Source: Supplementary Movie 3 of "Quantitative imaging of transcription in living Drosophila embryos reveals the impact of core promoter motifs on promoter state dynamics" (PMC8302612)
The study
The authors put different 100 bp core promoters behind the same snail enhancer (snaE) and at the same genomic site, then film transcription in living Drosophila embryos to ask how promoter motifs such as the TATA box affect it.

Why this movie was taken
It is one of three matched movies (1-3) of the snail promoter with different TATA sequences, sharing one intensity scale. Here the reporter is snaE<snaTATAmut<24xMS2-yellow: the first four bases of the TATA box are mutated. New RNA carries MS2 loops bound by MCP-GFP, giving a GFP spot at the transcription site; nuclei are marked with His2Av-RFP. The movie shows not the raw image but segmented nuclei, false-coloured by the GFP intensity of their spot: grey is inactive, yellow highly active; the exact values of the in-between colours (red, orange) are not given. Single panel, ventral region (presumptive mesoderm), nuclear cycle 14. Stacks were taken every 3.86 s; the printed clock (h:min:s) runs from 00:00:00 to 00:34:59. No scale bar in the frames.

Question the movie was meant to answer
With this TATA sequence, which nuclei show transcription during nuclear cycle 14, when, and how strongly?

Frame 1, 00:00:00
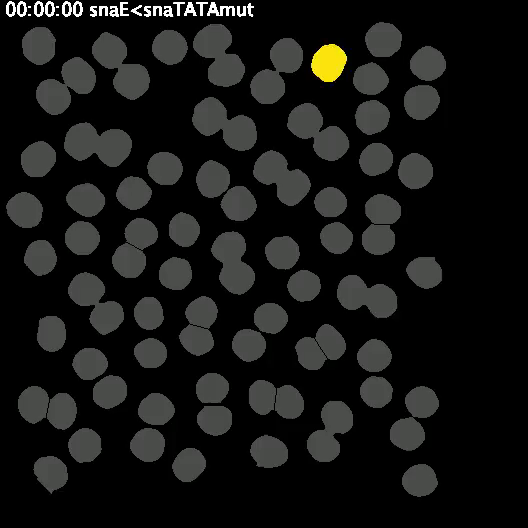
The system is the syncytial blastoderm of a Drosophila embryo, where nuclei share one cytoplasm before membranes enclose them during nuclear cycle 14. In these ventral, future mesoderm nuclei, Dorsal and Twist are known to activate the snail enhancer. The enhancer signals to the core promoter, where TFIID, through TBP, binds the TATA box and helps assemble the machinery that loads RNA polymerase II. Here the first four TATA bases are altered while enhancer and genomic site are unchanged, so differences from the matched movies should report what TATA contributes to how soon, how many and how strongly nuclei fire. Nascent MS2 RNA bound by MCP-GFP supplies the readout, so the signal follows polymerases currently on the gene rather than accumulated mRNA.

The nuclei have apparently just left mitosis 13: many small, rounded nuclei lie in close pairs, probably sisters. All but one are inactive, as expected because mitosis clears elongating polymerases and the promoter must reload before enough MS2 RNA accumulates to be detected. The lone nucleus scored highly active is puzzling this early; it could be unusually fast reactivation, but a bright MCP-GFP speck misassigned as a spot seems more likely. Later frames should help decide.

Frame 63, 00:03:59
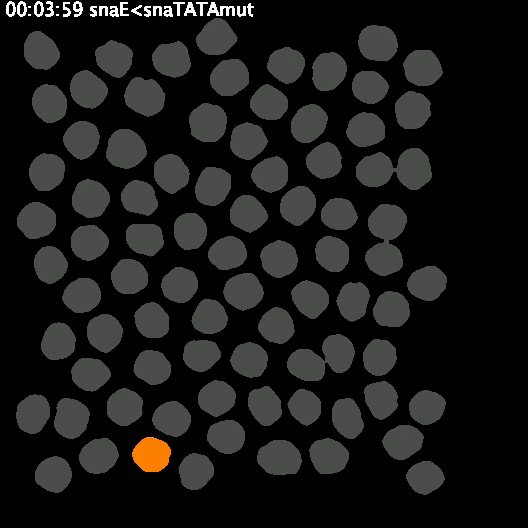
The tissue is still in the silent period after mitosis: nuclei are rebuilding and spreading out, but the TATA-mutant promoter has not begun sustained firing. Touching sister nuclei move apart over about three minutes into a nearly even array, and their outlines grow by about 15%. Probably centrosomal microtubules and cortical actin space them, while nuclear import and chromatin decondensation enlarge them.

Single nuclei flash up 44 times, in 35 of the 82 nuclei, each for only one 4 s frame and with no more repeats than chance would give. True transcription should persist longer: at the 25 bp per second used to model reporters of this design (PMC13120686), a polymerase needs about four minutes to cross the roughly 5.9 kb unit, and its finished MS2 loops stay on the gene for about three of them. The flashes, including those near 2:00 and 2:38, therefore fit misassigned MCP-GFP specks. The nucleus scoring at 3:59 could be an early initiation, but only persistence would show it. How much of this delay the TATA mutation causes needs the matched movies.

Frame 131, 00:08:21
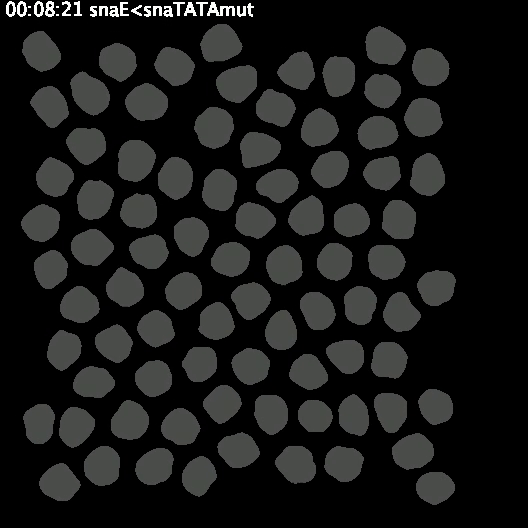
The TATA-mutant promoter is still not firing in a sustained way more than eight minutes into the movie, but one nucleus may be starting. It scores six times between 6:41 and 8:10, never in two frames running, whereas chance would give hardly any nucleus that many among the roughly 56 flashes of this interval. Weak firing that only now and then crosses the detection threshold fits it best.

The remaining flashes, among them those at 5:28 and 6:53, last one frame each and are spread over the nuclei almost as randomly as before. They still fit false spots better than polymerases crossing the gene. The candidate initiation at 3:59 did not persist, and at 8:21 every nucleus is silent.

The last touching neighbours are apart by about 5:00, and the nuclei hold their places with little further growth. Nuclear rebuilding alone therefore seems unlikely to explain the continuing silence. With the enhancer sequence intact, a plausible bottleneck is slow or unstable TFIID binding and preinitiation-complete assembly at the altered TATA box, but the movie shows neither enhancer occupancy nor TFIID, so only the matched movies can test this.

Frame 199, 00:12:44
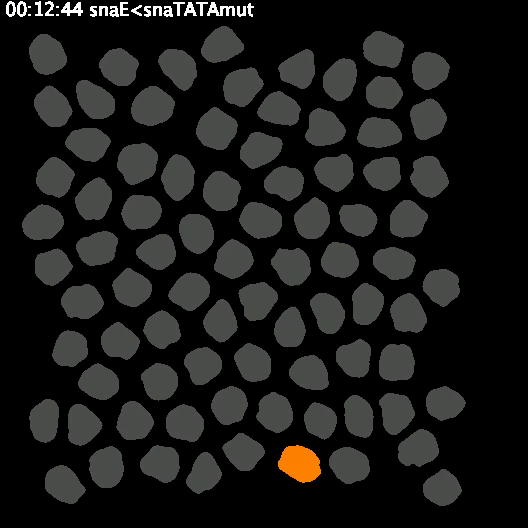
The TATA-mutant promoter has begun firing in a sustained way in one nucleus, while nearly all of the roughly 80 others stay silent. That nucleus, which had flickered before 8:21, scores in 42 of the 68 frames of this interval, almost continuously from 9:31, and is still active at 12:44. Its gaps last from 4 to about 15 s. Such recurrence fits successive polymerases loading onto one gene, with a signal close enough to threshold to be missed at times. Its class changes arbitrarily from one 4 s frame to the next, which no gene could do, so class cannot be read as strength here.

Its neighbour scores ten times, mostly between 9:27 and 10:56, and three nuclei elsewhere score five or six times each. Chance would give few if any such nuclei, so these may be firing weakly or briefly. The lone flashes remain doubtful.

One nucleus starting alone suggests a rare, chance-driven initiation step, perhaps TFIID engaging the altered TATA box.

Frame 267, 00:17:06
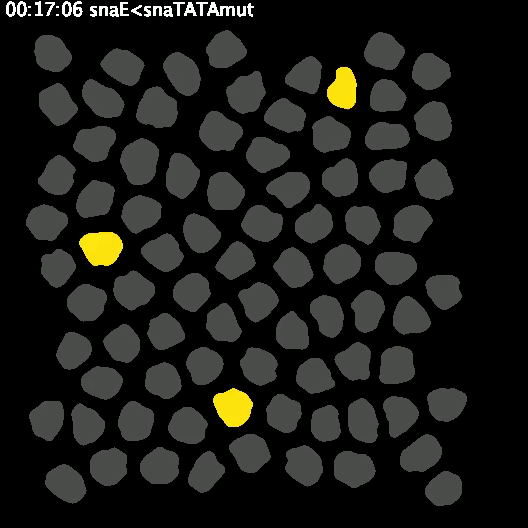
The TATA-mutant promoter completes one long burst and otherwise fires rarely. The nucleus already active at 12:44 goes on scoring, with short gaps, until 14:09 and then falls silent for over a minute, scoring only three isolated times afterwards. Counted from 9:31 the burst lasts about 4.6 min, longer than the roughly four minutes one polymerase probably needs to cross the gene (PMC13120686). It therefore needed more than one initiation, but not many minutes of them. The thinning signal before 14:09 fits the last polymerases running off.

Elsewhere firing is scattered, but not wholly random. Ten other nuclei score six or more times each in these four minutes, where chance would give less than one; one scores twelve times and another ten, bunched around 14:00. These are probably genes with so few polymerases that they cross threshold only at moments. Twenty-two nuclei score once and remain doubtful.

Three widely separated nuclei score at 17:06. The scattered pattern favours chance events within each nucleus over a spreading signal.

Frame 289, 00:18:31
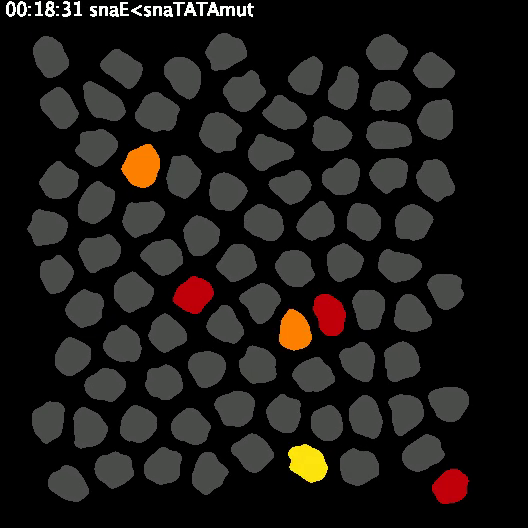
The TATA-mutant promoter is now firing in a few more nuclei, still unsynchronised. One nucleus begins at 17:22 and scores in 16 of the next 19 frames, as expected if several polymerases have loaded onto one gene. A second, far from it, scores repeatedly from 17:33. It is the same nucleus that fired until 14:09, so this promoter has entered a second burst after about three and a half quiet minutes, long enough for the gene to have emptied in between. A re-firing nucleus suggests that the altered TATA box can be re-engaged, and that some nuclei may be more prone to fire than others.

A third nucleus scores nine times, mostly before 17:40, and three more score five or six times, probably weak firing near threshold. Of the three nuclei active at 17:06, none continues, so those give no support for a strong start.

Six of roughly 80 nuclei score at 18:31. Low output could reflect short bursts, few polymerases per burst, or both.

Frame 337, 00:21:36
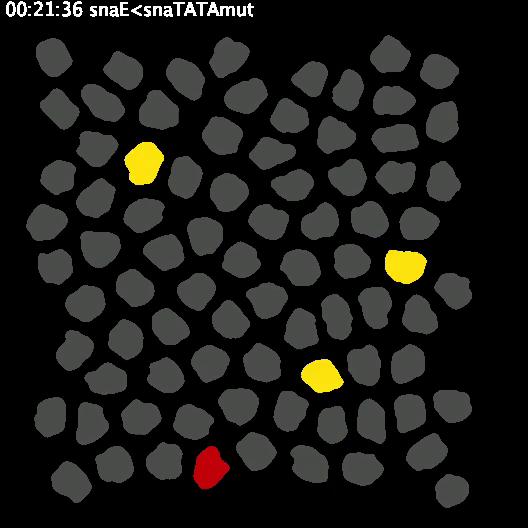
The TATA-mutant promoter can keep reinitiating in the occasional nucleus, without recruiting the tissue. The two nuclei that looked most convincing earlier carry on, each scoring in 40 of these 48 frames. One is still active at 21:36, while the other thins out and is silent then. Each has now fired for about four minutes, the time one polymerase probably needs to cross the gene, so continued activity starts to require repeated loading. This suggests that the altered TATA box still permits assembly, and that entering a productive state is rare.

Four other nuclei score 11 to 17 times each, in loose runs broken by gaps of many seconds, where chance would give none. One of them, part of the adjacent pair seen earlier, flickers on until 20:19. Probably these genes carry so few polymerases that they hover around detection, which supports a weakly firing minority alongside the two steady nuclei. Eighteen nuclei score once and remain doubtful. Active nuclei number between one and seven, with no upward trend in this interval.

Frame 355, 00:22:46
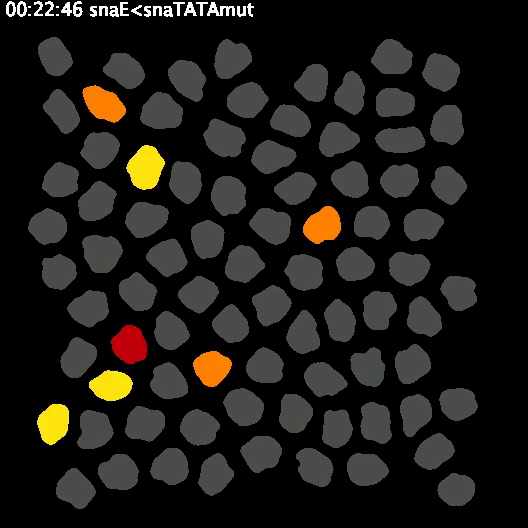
The TATA-mutant promoter now holds steady firing in one nucleus and has lost it in another. The first, active since 17:22, scores in 14 of these 18 frames, and its longest silence is about 12 s. Elongating polymerases are unlikely to leave and be replaced that fast, so these are probably missed spots rather than the promoter switching off. At more than five minutes it has outlasted a single polymerase's passage, so new polymerases must have loaded. The second, in its repeat burst since 17:33, scores for the last time at 22:00 after about four and a half minutes, as if its promoter stopped initiating and the remaining polymerases ran off.

Five other nuclei score three to five times, against about two expected by chance, so one or two may be firing weakly; one of them scores in three of the last four frames, a possible new start. The 14 that score once, and seven that score twice, are about what random false spots would give.

Seven nuclei are active at 22:46. This only matches the earlier maximum and is not yet recruitment.

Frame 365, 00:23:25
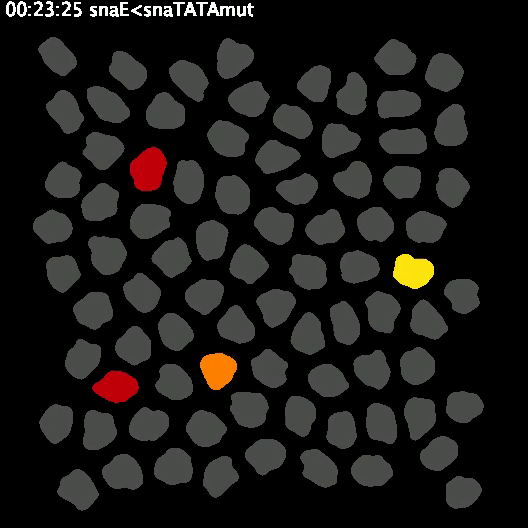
The TATA-mutant promoter now holds transcription in three separate nuclei at once, while the rest show only scattered activity. The nucleus firing since 17:22 scores in all ten frames of these 39 s, a second in nine and a third in six. The gaps last under about 20 s, too brief for polymerases to clear the gene and be replaced, so they are probably missed spots. Polymerases already elongating could sustain the two newer signals, so new initiation during the interval need not be assumed. The first, now at about six minutes, can only be maintained by reloading.

Outside these three, 13 nuclei score once, three twice and three three times. Most of this matches chance, though the three with repeats may be firing weakly.

Active nuclei number two to seven without a clear climb, ending at four. A simple reading is that the altered TATA box rarely allows productive initiation, but rarely is not never.

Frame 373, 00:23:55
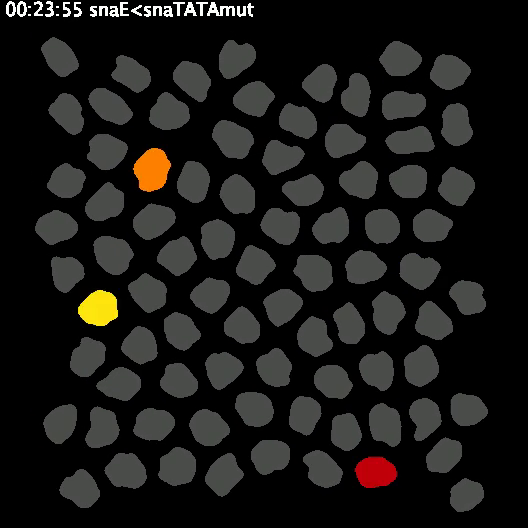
The TATA-mutant promoter now shows clearly sustained transcription in only one nucleus, so the joint activity of three nuclei in my last note was brief or straddled the detection limit. This nucleus scores in all eight frames, as expected if several polymerases are still travelling along the gene.

The other three nuclei active at 23:25 diverge. One scores for the last time at 23:32; a second returns only at 23:44 and 23:52; the third scores in four of the first six frames, until 23:48. Polymerases may be running off without replacement, but silences under 30 s could equally be weak signal missed.

Another nucleus is active at 23:52 and 23:55, a possible new start that still needs persistence. Thirteen nuclei score once each, about what random false spots would give. Active nuclei range from one to six with no upward trend over these 30 s, still consistent with rare productive initiation at the altered TATA box.

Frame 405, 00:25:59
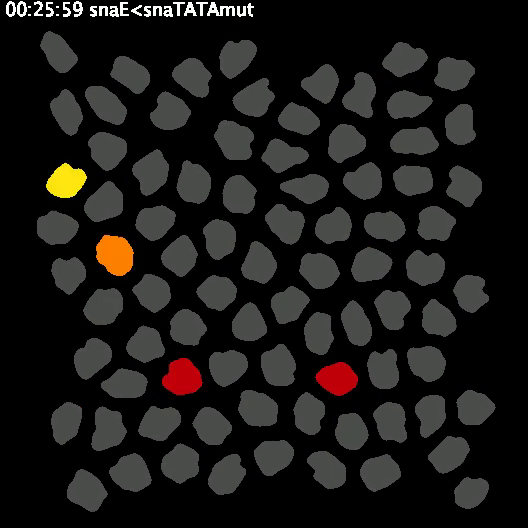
The TATA-mutant promoter kept three nuclei transcribing together for about another minute, and then all three faded. The nucleus that began at 17:22 scores in almost every frame to 25:01, drops to scattered scores, and is last active at 25:47. Firing for over eight minutes, about twice the time a polymerase probably needs to cross the gene (PMC13120686), it is the clearest case of repeated reinitiation. Its silence at 25:59 is too short to prove that it has ended.

Two others, far apart, each score in 15 of the 32 frames. One is almost continuous from 24:07 to 24:57, the other thins out after 25:00. Their runs of one to two minutes are shorter than a single polymerase's passage, so weak signal dipping below threshold fits better than completed bursts.

Two more score eight times each. Seventeen nuclei score once, and active nuclei number one to seven of about 80. Thus even nuclei that fire do not recruit neighbours or stay on reliably, consistent with infrequent reinitiation at the altered TATA box.

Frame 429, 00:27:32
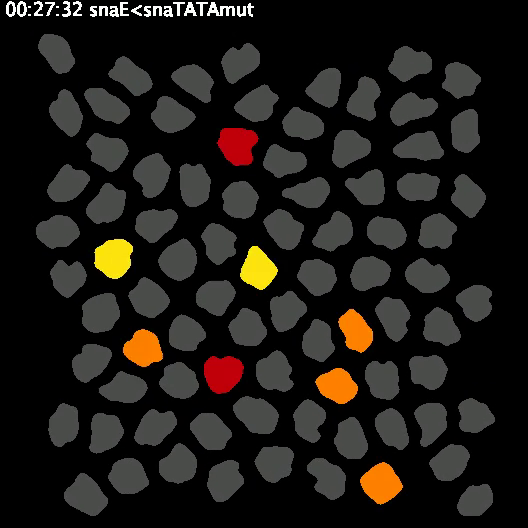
The TATA-mutant promoter now keeps more nuclei transcribing at once than before, though still only a handful of about 80. One nucleus scores in all 24 frames of these 93 s and a second in 20, best explained by several polymerases travelling along each gene. A third, silent at 25:59, scores in 15, filling in after 26:30, and is a likely new start.

Three more build up or flicker. One scores nine times, first loosely and then in most frames near the end; another, silent for the first 40 s, scores eight times; a third scores nine times with gaps of up to about 20 s and then stops after 27:05. Runs this short and broken are briefer than a polymerase probably needs to cross the gene, so weak signal around threshold fits better than completed bursts.

Fifteen nuclei score only once, so the peak of nine active nuclei partly reflects doubtful spots. The persistent nuclei lie scattered among silent ones, suggesting that the altered TATA box still supports initiation independently in each nucleus, but infrequently. Whether this is a lasting rise needs later frames.

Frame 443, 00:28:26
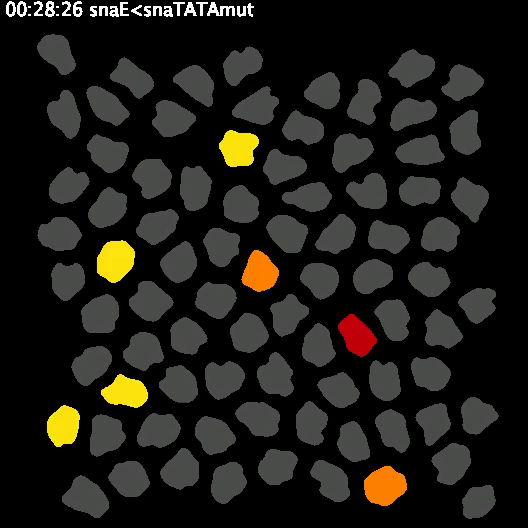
The TATA-mutant promoter now keeps about six nuclei transcribing together, so the rise noted earlier is holding for almost another minute rather than fading. Four nuclei score in 13 or 14 of the 14 frames, best explained by several polymerases already on each gene. A fifth, silent at 27:32, scores in nine, a likely new start, and a sixth in eight. A seventh, continuously active earlier, scores in the first five frames and then only at intervals, so its gene is probably emptying about two and a half minutes after it began.

These nuclei are mostly separated by silent ones, and they were not found closer together than chance would place them. The altered TATA box can therefore support sustained firing once a nucleus starts, while starting remains rare and independent.

Other nuclei score once to six times each, so the totals of six to nine of about 80 still include doubtful spots. More nuclei may be completing a slow initiation step, or gradually strengthening activity may be crossing the detection threshold; one nucleus that scores more often toward 28:26 fits the latter.

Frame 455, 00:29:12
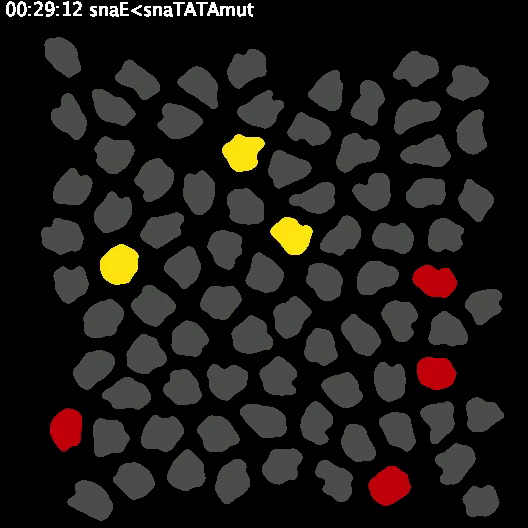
The TATA-mutant promoter still holds a small group of nuclei in transcription, but the group has stopped growing and may be shrinking. Of the persistent nuclei, four score in 11 or 12 of the 12 frames. Their few gaps are single frames, so probably missed spots, and polymerases already on each gene could sustain these signals without new initiation. One of the four is silent at 29:12 only. A fifth is nearly continuous until 28:49, then scores once more and stops. It could be running off without reloading, but so short a silence could also be weak signal slipping below detection.

A sixth scores in half of the frames, three of them at the end, and may be settling into steady firing.

Twelve other nuclei score only once, about what random false spots would give. Totals stay at five to nine of about 80 partly because of these doubtful spots, so recruitment at the altered TATA box has not continued.

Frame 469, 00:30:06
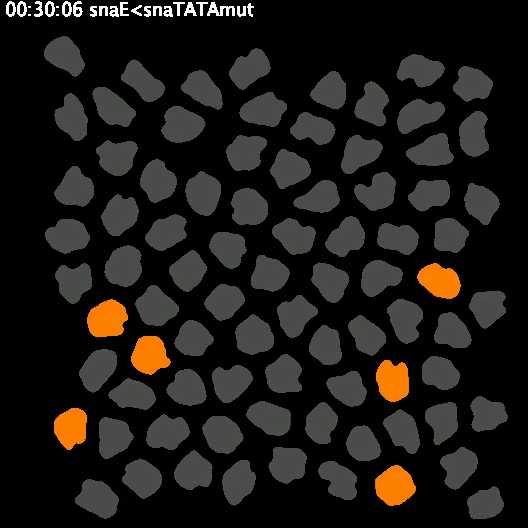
The TATA-mutant promoter now holds only two nuclei in near-continuous transcription, so the small group that peaked at about six around 28:26 has dwindled further. These two score in 13 and 12 of the 14 frames, and their silences last a single frame. They are probably missed spots on genes still carrying several polymerases.

Three of the earlier group are giving out. One scores eight times, with widening gaps; a second scores nine times and is silent at the end; a third, steady until 29:12, scores only twice more and not after 29:39. Such flickering decline fits polymerases running off with too little reloading, although weaker signal near threshold would look alike.

Eight nuclei score once. Active nuclei fall to as few as three and return to six at 30:06, but most of those six are not persistent, so this is not yet renewed recruitment. Overall, reinitiation at the altered TATA box apparently rarely sustains activity for long, though gradual loss of enhancer input or fluorescence could also contribute.

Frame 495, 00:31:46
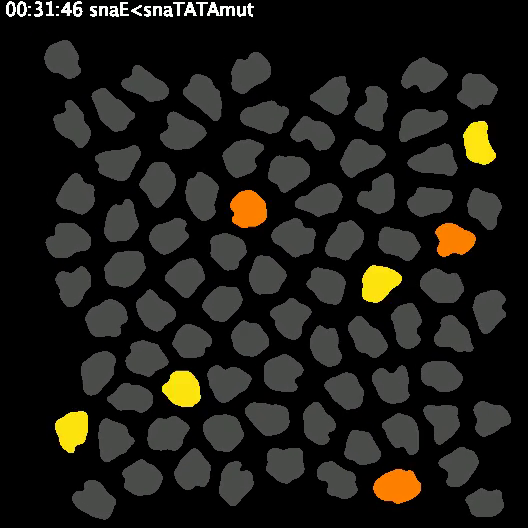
The TATA-mutant promoter maintains low, scattered output rather than dying away, so the dwindling I described has levelled off. One nucleus scores in all 26 frames of these 100 s. It has now fired for more than five minutes, longer than one polymerase probably needs to cross the gene, so new polymerases must have loaded. A second scores in 22, with gaps of one frame, probably missed spots.

Two more, silent or nearly so before, score in 12 frames each, in loose runs separated by 4 to 30 s. These could be short pauses between bursts, but the gaps are too brief for a gene to empty and refill, so weak firing near threshold is likelier. Two others score eight and nine times, again more than chance explains.

Twenty nuclei score once. Active nuclei number three to nine of about 80, and the seven at 31:46 include doubtful spots. Initiation at the altered TATA box apparently remains possible late in the movie, but most nuclei still show no convincing activity.

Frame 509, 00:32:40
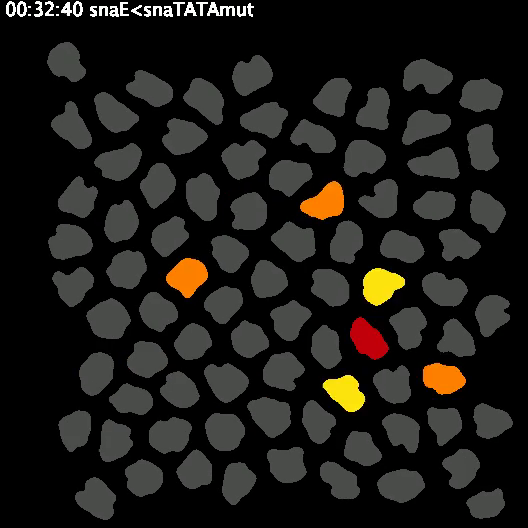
The TATA-mutant promoter is still producing scattered output, and its steadiest nucleus has stopped. This nucleus, scored in nearly every frame since 26:07, is last active at 31:46 and scores in none of these 14 frames. A burst of about 5.7 min followed by almost a minute of silence fits a promoter that stopped initiating while its last polymerases ran off, though a spot drifting out of focus could look alike.

Another nucleus scores in 13 of the 14 frames and is silent only at 32:40. One silent frame cannot end a burst, since a gene takes minutes to empty.

Two more nuclei score in ten frames each, with gaps of a few frames, and are probably firing near threshold. A further nucleus scores in three of the last four frames, a possible start that needs persistence. Eighteen nuclei score only once, so the brief peak of nine active of about 80 is not recruitment. Initiation at the altered TATA box still looks infrequent and independent.

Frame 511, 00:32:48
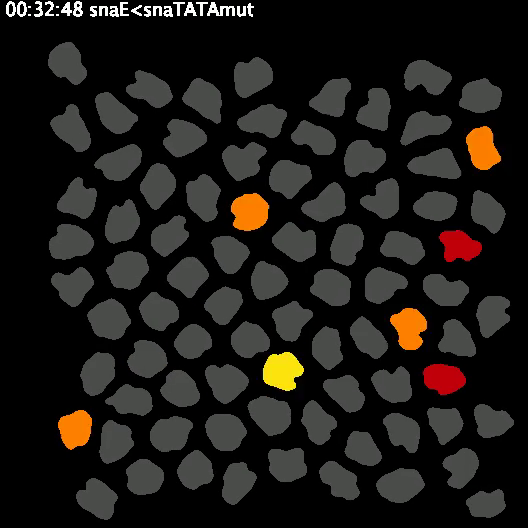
The TATA-mutant promoter probably changed little in these 8 s, although the set of nuclei scored as active is almost entirely replaced. At the elongation rate used for reporters of this design, about 25 bp per second (PMC13120686), a polymerase would move only about 200 bp in this time, too little to clear the gene. The turnover therefore measures detection, not promoters switching. Two nuclei that had scored in most recent frames, silent together at 32:40, are back by 32:48, as expected of genes that still carried polymerases during the gap.

Only one of the six nuclei active at 32:40 scores at all three times, a possible start. Both nuclei that appeared suddenly at 32:40 after a silence are silent 4 s later or soon after, so they were probably false spots. In one adjacent pair, one nucleus goes silent as the other returns, a possible misassignment. Thus the count of seven of about 80 is not recruitment.

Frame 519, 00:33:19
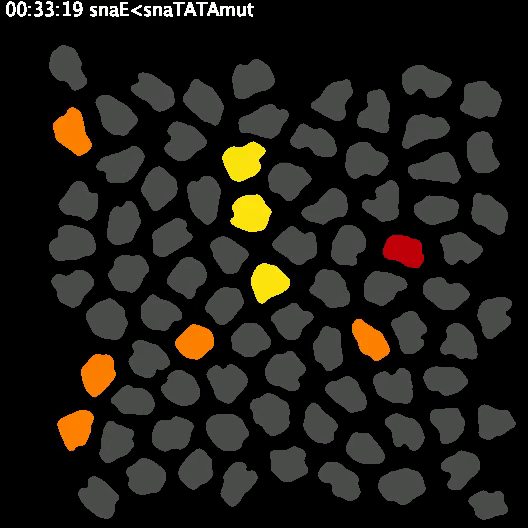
The TATA-mutant promoter still keeps a few separate nuclei transcribing: two of the seven active at 32:48 score in every frame of these 31 s, as polymerases already along each gene would allow without new initiation. Both had been scoring for much longer, so their genes are probably being reloaded.

Four more nuclei score in four or five of the eight frames, increasingly toward the end, and may be new weak starts. Two of them miss the same frames, but they are one pair among many and the other two miss different ones, so this need not mean a shared loss of detection. The nucleus I took as steady at 32:48 was silent 4 s later and flickered only briefly since, so that case weakens.

Active nuclei rise from five to nine of about 80, but this only matches the earlier maximum. Fourteen nuclei score once, so recruitment at the altered TATA box remains unproven.

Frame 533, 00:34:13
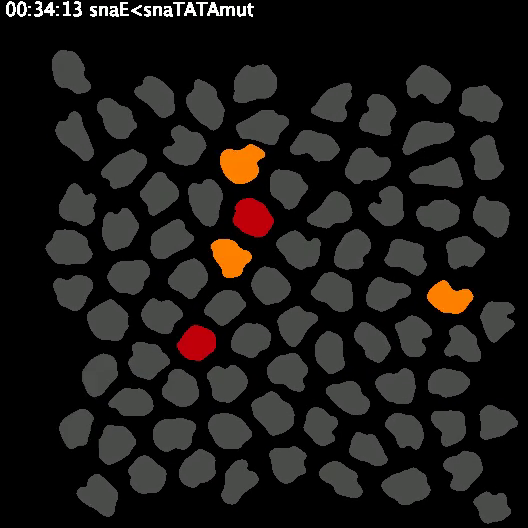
The TATA-mutant promoter now keeps four nuclei transcribing almost continuously. One nucleus scores in all 14 frames; a second is silent only at 34:13, and a third misses two single frames. These gaps are probably missed spots. The fourth, a close neighbour of the first, scores in every frame to 33:46 and then flickers. Polymerases already along each gene could sustain all four without new initiation, and one silent score cannot show that the second has stopped.

The first and fourth nuclei need not be coupled: one stays steady as the other becomes intermittent, and other bordering nuclei stay mostly silent.

A fifth nucleus scores eight times, and ten more score three to five times where chance would give about two, so weak firing near threshold is probably spreading to more nuclei. Active nuclei reach twelve of about 80 at 34:01, the highest count so far, then fall to five at 34:13. So brief a peak is partly doubtful spots, and initiation at the altered TATA box remains sparse.

